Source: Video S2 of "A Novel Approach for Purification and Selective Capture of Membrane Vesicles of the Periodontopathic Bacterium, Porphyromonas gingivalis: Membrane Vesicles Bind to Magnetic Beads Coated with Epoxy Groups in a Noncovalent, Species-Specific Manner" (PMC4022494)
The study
The authors work on a way to purify membrane vesicles (MVs) released by the periodontal bacterium Porphyromonas gingivalis using magnetic beads, and test whether the purified vesicles are still biologically active on cultured human oral epithelial cells.

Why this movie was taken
It is the negative control, without vesicles, for a companion movie (Video S1) in which purified MVs were added at 20 µg/ml. Ca9-22 cells (an oral squamous cell carcinoma line) were grown to confluence on a poly-L-lysine-coated glass-bottom dish, and the culture medium was replaced with Eagle's balanced salt solution (EBSS) alone. Phase contrast, 40x objective, stage-top incubator; no fluorescent marker, so grey levels are phase contrast only. Single panel, 60 frames, 30 s apart, for about 30 min. The image is 170 µm wide; no clock or scale bar is visible in the two frames seen.

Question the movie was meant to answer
How do the shape, movement and contacts of the cells in a monolayer behave over 30 min in EBSS without vesicles?

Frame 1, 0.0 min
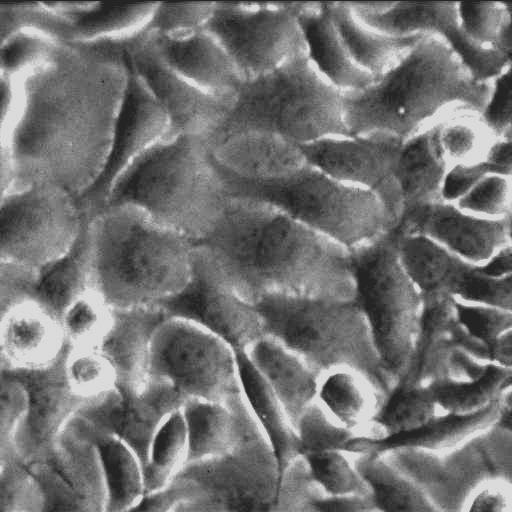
Ca9-22 cells are transformed oral keratinocytes that still build an epithelial sheet. They grip the coated glass through integrin adhesions and, in epithelia generally, join neighbours through cadherin junctions and desmosomes anchored to actin and keratin. Actin polymerisation pushes flat lamellae outward while myosin contracts the cortex, so even a confluent sheet can keep shifting its borders. *P. gingivalis* vesicles carry gingipain proteases; in other work, purified gingipains cleave adhesion proteins on gingival keratinocytes and make them round up and detach within about 45 min (PMC7198712). This dish receives none, so it tests what the balanced salt solution, with glucose and divalent ions but no serum growth factors, does by itself.

At the start the monolayer is essentially closed and well attached. Most cells are broad and thin, some with nuclei and nucleoli visible, and they meet along continuous borders. Several margins are scalloped or finely ribbed, as where a broad central cell meets the cell below it, which suggests ruffles or lamellae overlapping a neighbour. Narrow, elongated cells are wedged between wide ones, so spreading and crowding are uneven. A few rounded cells have strong phase halos because they stand tall; they could be mitotic, loosely attached or dying, and one frame cannot decide. Their rounding owes nothing to vesicles and sets the baseline.

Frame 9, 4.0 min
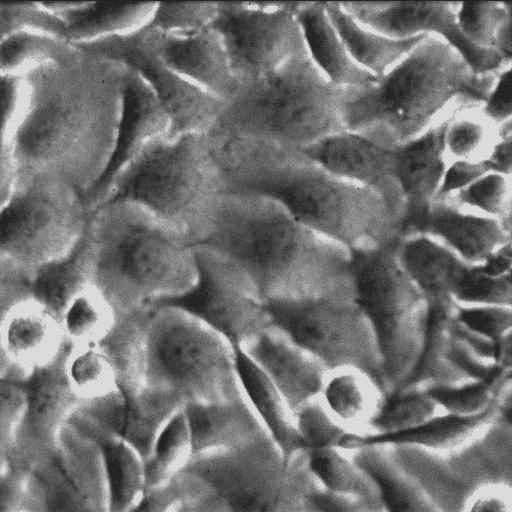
The sheet stays closed while its cells keep remodelling their edges, so over these four minutes salt solution alone has not broken contacts or triggered a new wave of rounding. The clearest change is the small oval cell in the upper middle of the sheet. Its outline fades progressively from about 1.5 min until it almost merges with its neighbours. It has probably flattened, or a neighbour's lamella has slid over it; phase contrast cannot separate these.

The broad central cell's ribbed lower margin also becomes smoother, as if its ruffles had settled, while the cell to its left draws its lower corner into a sharper lobe. Actin-driven protrusion balanced by myosin contraction could produce such local changes without moving whole cells far. A slight focus shift may exaggerate the softening.

The tall rounded cells persist at their sites, without visible division or spreading, so they remain unclassified.

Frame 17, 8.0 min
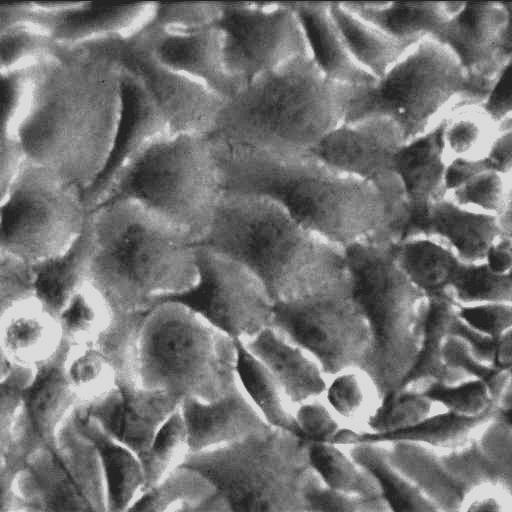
The monolayer holds together while individual cells push out and fold their edges, so EBSS alone still permits active remodelling. The dark spindle-shaped cell loses its thin lower tail by 5 min, just as the broad cell below it shows a ribbed lamellar edge along the same strip; the tail was either withdrawn or covered. The large cell beside the spindle raises a small rounded fold at their shared border. It appears from about 4.5 min, is distinct by 5.5 min and persists. An actin ruffle caught against the neighbour is likely; a blunt bleb is also possible.

Above the wedged cell beside the spindle, a fan-shaped cell pushes its curved margin outward by a few micrometres. Near the upper right, a formerly narrow cell becomes dome-shaped by spreading a rounded lamella towards the cell above, most clearly after 6.5 min. The wedged cell instead gains sharper, brighter borders, as if thickening under cortical tension. At the right edge, one of the crowded narrow cells widens its blunt end into a smooth, bright-rimmed knob while its tail stays narrow, which looks more like a spreading lamella than rounding.

The broad central cell's lower edge looks ribbed again, so its earlier smoothing was temporary or partly focus. The tall rounded cells still neither divide nor spread.

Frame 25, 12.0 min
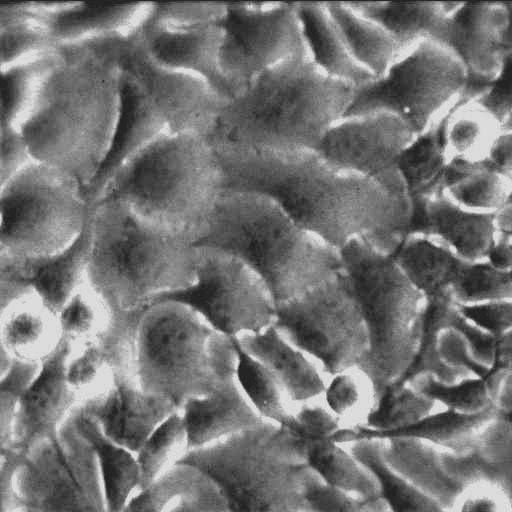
The cells keep trading territory at their edges without breaking the sheet, so after 12 min EBSS alone still supports protrusion and contact. The fan-shaped cell above the wedged cell advances its curved margin slightly and gains a brighter rim, while the adjoining lobe of its left neighbour shrinks. Probably Arp2/3-driven actin growth extends one lamella as the other withdraws, though the first may simply slide over the second.

The large cell's fold beside the spindle-shaped cell broadens instead of collapsing. Blebs in other cells usually retract within a minute or two, so this lifetime favours an actin-supported fold or overlapping lamella.

The small cell below the wedged cell loses its smooth round outline late in the interval, and the lowest cell of the left rounded cluster becomes less sharply ringed; flattening, overlap or focus could explain either. The other tall rounded cells persist without dividing, and no wave of rounding has begun.

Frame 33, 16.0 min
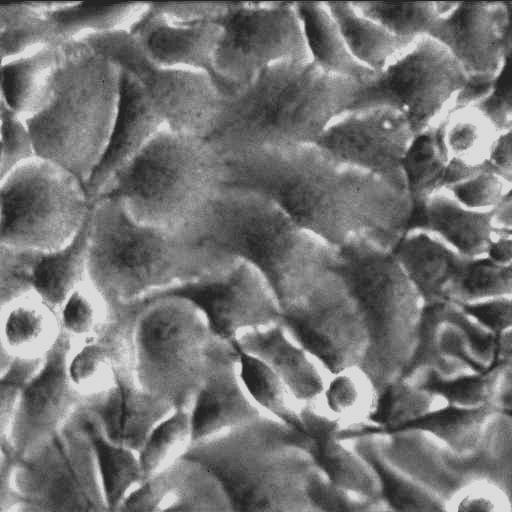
The cells reverse some of their earlier territorial gains while the sheet stays closed, as expected if adhesion is intact and protrusion and contraction alternate locally. The fan-shaped cell above the wedged cell loses its broad dome and becomes narrower and more angular. Meanwhile its left neighbour extends a long, ruffled lower margin towards it, clearest from about 14 min. The neighbour's lamella probably pushes over the fan-shaped cell, though that cell may also retract under myosin tension. At the upper left, a broad cell draws back its outer margin by about 2 µm, and the cells at the sheet's edge follow it.

The large cell's fold beside the spindle-shaped cell fades from about 14 min and almost merges with the cell body. It lasted roughly ten minutes, so a slow actin fold settling still fits better than a bleb.

Just inside the rim of the dome-shaped cell at the upper right, a dark-edged ring forms at about 13.5–14 min, brightens at its centre by 15 min and becomes a compact phase-bright body. A ruffle closing into a macropinosome would look like this, as in other cells where ruffles seal around fluid (PMC8355319); surface material is also possible. The other bright dot nearby is older: it has sat on the adjoining cell from the start.

The lowest cell of the left cluster regains a sharp ring, so its earlier softening was not lasting flattening and may have been focus. No new wave of rounding has begun.

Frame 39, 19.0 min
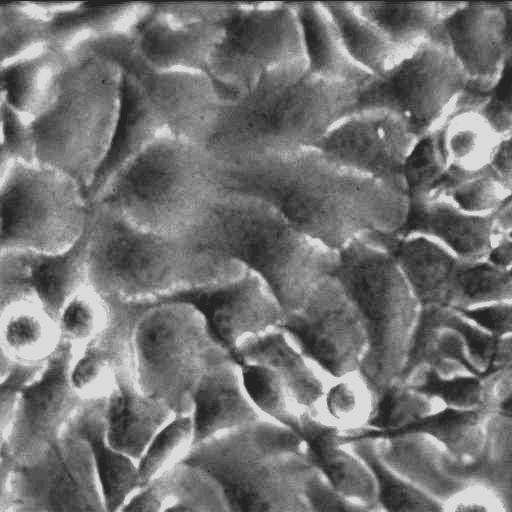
The sheet's cells keep remodelling without separating, and the contest above the wedged cell now looks more like overlap than retreat. The fan-shaped cell's left neighbour extends its ruffled margin into a rounded tongue, first distinct at about 17.5 min, while the fan-shaped cell's far border stays almost in place. The tongue has probably crawled over it, driven by actin polymerisation at its edge; phase contrast cannot show which membrane lies on top.

The large cell beside the spindle now yields ground to the smaller cell below it, whose darker body rises along the spindle's flank behind a thin new border. One cell probably retracts as the other spreads, or the smaller one slides under.

The wedged cell's border with the spindle-shaped cell dims, perhaps because their facing edges flatten together. Its opposite end keeps a row of small bright knobs, which could be ruffles or small blebs.

The bright body inside the dome-shaped cell moves inward, its distance from the older dot on the neighbouring cell growing from about 9 to 11 µm. Inward traffic of a fluid-filled vesicle fits, although surface flow could do it. The tall rounded cells neither divide nor spread.

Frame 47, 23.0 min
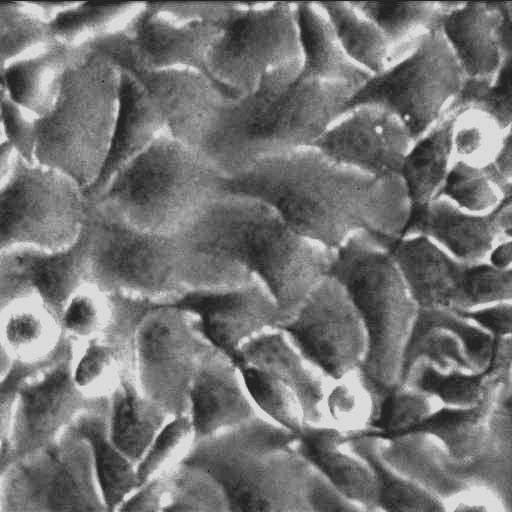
The sheet stays continuous while its cells rearrange most around the tall rounded cell at the upper right. The dark, narrow cell between it and the dome-shaped cell widens along their shared edge, mostly after about 21 min, and the fine strands there give way to one continuous border. It is probably spreading into poorly covered space, helped by the rounded cell's slight shift away. The cell below gains a sharper, more angular rim, consistent with cortical tension.

The bright body inside the dome-shaped cell changes from elongated, briefly almost double, to round by 22.5 min. Fusion or rounding of a fluid-filled vesicle fits, though turning surface material could look similar.

Beside the wedged cell, the ruffled tongue loses its distinct rounded tip, suggesting that its advance has stalled or its edge has flattened. The spindle-shaped cell's lower border brightens again, so its earlier dimming was reversible or partly focus.

The tall rounded cells are changing, in different ways. The lower-right one has compacted steadily, its dark interior falling from about 145 to 60 µm² since the start and growing paler. The lowest cell of the left cluster has instead become darker and more elongated. These opposite trends make a simple focus shift unlikely. Neither cell divides or respreads, and no wave of rounding or detachment begins.

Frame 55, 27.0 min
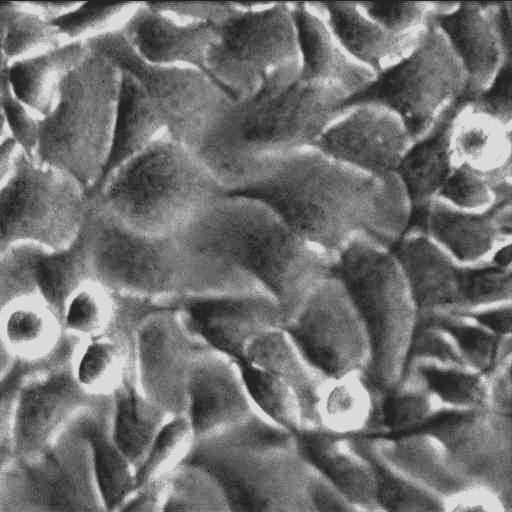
The sheet stays closed as its cells shift their contacts, and the clearest advance is in the upper middle. There a broad cell pushes a rounded lamella down over the cell below it, its curved edge moving forward by about 2 µm per minute from 24 min. Actin-driven spreading on top of the neighbour is likely, though spreading beneath it would look much the same.

At the upper right, the narrow, dark cell beside the tall rounded cell fills more of the gap towards the cell above, while the rounded cell's tapered strand shortens to a stub. The strand may be an adhesive retraction fibre being released, with the neighbour spreading into the vacated space. From about 24.5 min the rounded cell's outline becomes irregular and its interior mottled. Small blebs or ruffles could do this, but it neither divides nor clearly breaks down.

The bright body in the dome-shaped cell shrinks steadily while staying bright until about 25.5 min, then fades to a trace by 26.5–27 min. Shrinkage before fading fits a macropinosome losing fluid better than a focus shift, although the older dot on the neighbouring cell also dims and thin borders soften by 27 min. The wedged cell's bright knobs fade too, probably as its ruffles settle, with the same caveat. No wave of rounding or detachment begins.

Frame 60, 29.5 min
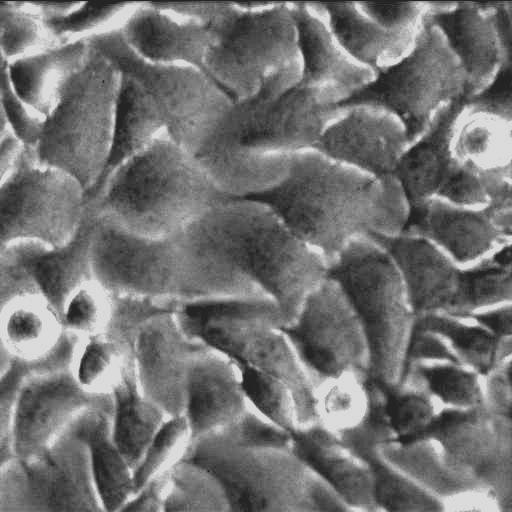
The sheet keeps remodelling to the end while staying closed, so about 30 min in EBSS alone causes no wave of rounding or detachment here. The upper-middle cell's rounded lamella keeps advancing over its lower neighbour, reaching about 11 µm since 24 min, so at least one cell is still protruding strongly without serum.

Below the lower-right rounded cell, the long dark band thins from about 28 min and breaks up, leaving a short remnant by 29 min. Neighbouring lamellae have probably spread over a narrow cleft, although a thin cell process retracting would look similar. The wedged cell beside that rounded cell also loses the sharp outline of its rounded far end, which blends into its neighbour; flattening or overlap driven by actin protrusion could do this.

Thin borders sharpen slightly across the sheet, so the softening at 27 min was probably partly focus. The body in the dome-shaped cell nevertheless stays faint, which favours real shrinkage or loss.

The tall rounded cells remain attached without dividing or respreading. The lower-right one ends small inside, pale and mottled, which could be early death or continued rounding. Their fate is unresolved, but their rounding needs no vesicles.

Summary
Ca9-22 cells form an epithelial sheet by gripping the coated glass and each other, while actin-driven protrusion and myosin contraction probably keep reshaping their edges. In EBSS the monolayer stays essentially closed for all 29.5 min, but its cells never become quiet. A small oval cell in the upper middle fades into its neighbours by 4 min, flattened or overlapped. Beside the spindle-shaped cell, a fold rises from 4.5 min and fades from about 14 min, a lifetime that suits an actin fold better than a bleb; the large cell that carried it then loses its flank to the cell below. The fan-shaped cell spreads by 8 min; from 14 min its left neighbour's ruffled margin advances, probably over it, and forms a tongue by 17.5 min. A phase-bright body forms from a dark-edged ring in the upper-right dome-shaped cell at about 14–15 min, moves inward and shrinks away by 27 min, as a macropinosome might. From 21 min a dark, narrow cell spreads beside the upper-right rounded cell, and from about 24 min an upper-middle cell pushes a broad lamella about 11 µm over its neighbour. The conspicuous tall rounded cells were present from the start, stay attached and show no visible division, though the lower-right one keeps compacting.

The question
Over 30 min in EBSS without vesicles, the cells change shape locally, ruffle, overlap and exchange territory, but keep their contacts and mostly stay in place. No wave of rounding or detachment develops. The 0, 16 and 29.5 min frames show this best: the sheet remains closed and the main tall rounded cells remain at their sites. In Video S1, with vesicles, cells pull apart within minutes: cell-free glass covers roughly 5% of the field by 8 min and about a quarter by the end, while no such area opens here. The movie therefore answers its question clearly for this field and works as a control for the loss of cover. Its limits are that one field cannot show variability and phase contrast cannot test junction integrity. The lower-right cell's compaction shows that isolated shape changes occur without vesicles.

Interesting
First, two cells advance far over neighbours in a closed sheet. The fan-shaped cell's left neighbour carries its tip about 17 µm sideways between 8 and 20 min, and the upper-middle lamella moves about 2 µm per minute from 24 min. This could mean that contact inhibition is weak in this carcinoma line, but migrating normal epithelial sheets also extend hidden lamellipodia beneath neighbours (PMC8784505). I am fairly sure of the advances, less sure of which cell is on top. Mosaic membrane labelling with confocal side views, with and without Arp2/3 inhibition, would test it.

Second, the dark band below the lower-right rounded cell is broad at 0 min, thinner at 8 and 16 min, and a remnant at 29.5 min. Neighbours may be covering a thin cell, or it may be retracting; confidence in the cause is low. Labelling single cells would distinguish these.

Third, the lower-right rounded cell's dark interior shrinks steadily from about 145 µm² at 0 min to 54 µm² at 27 min and less at the end, becoming pale and mottled. The lowest cell of the left cluster darkens over the same time, so focus alone is an unlikely cause. This may be early death, surface blebbing or continued rounding; the change is clear, its cause is not. Annexin V and a membrane-impermeant DNA dye, plus a chromatin marker to check for mitosis, would decide.

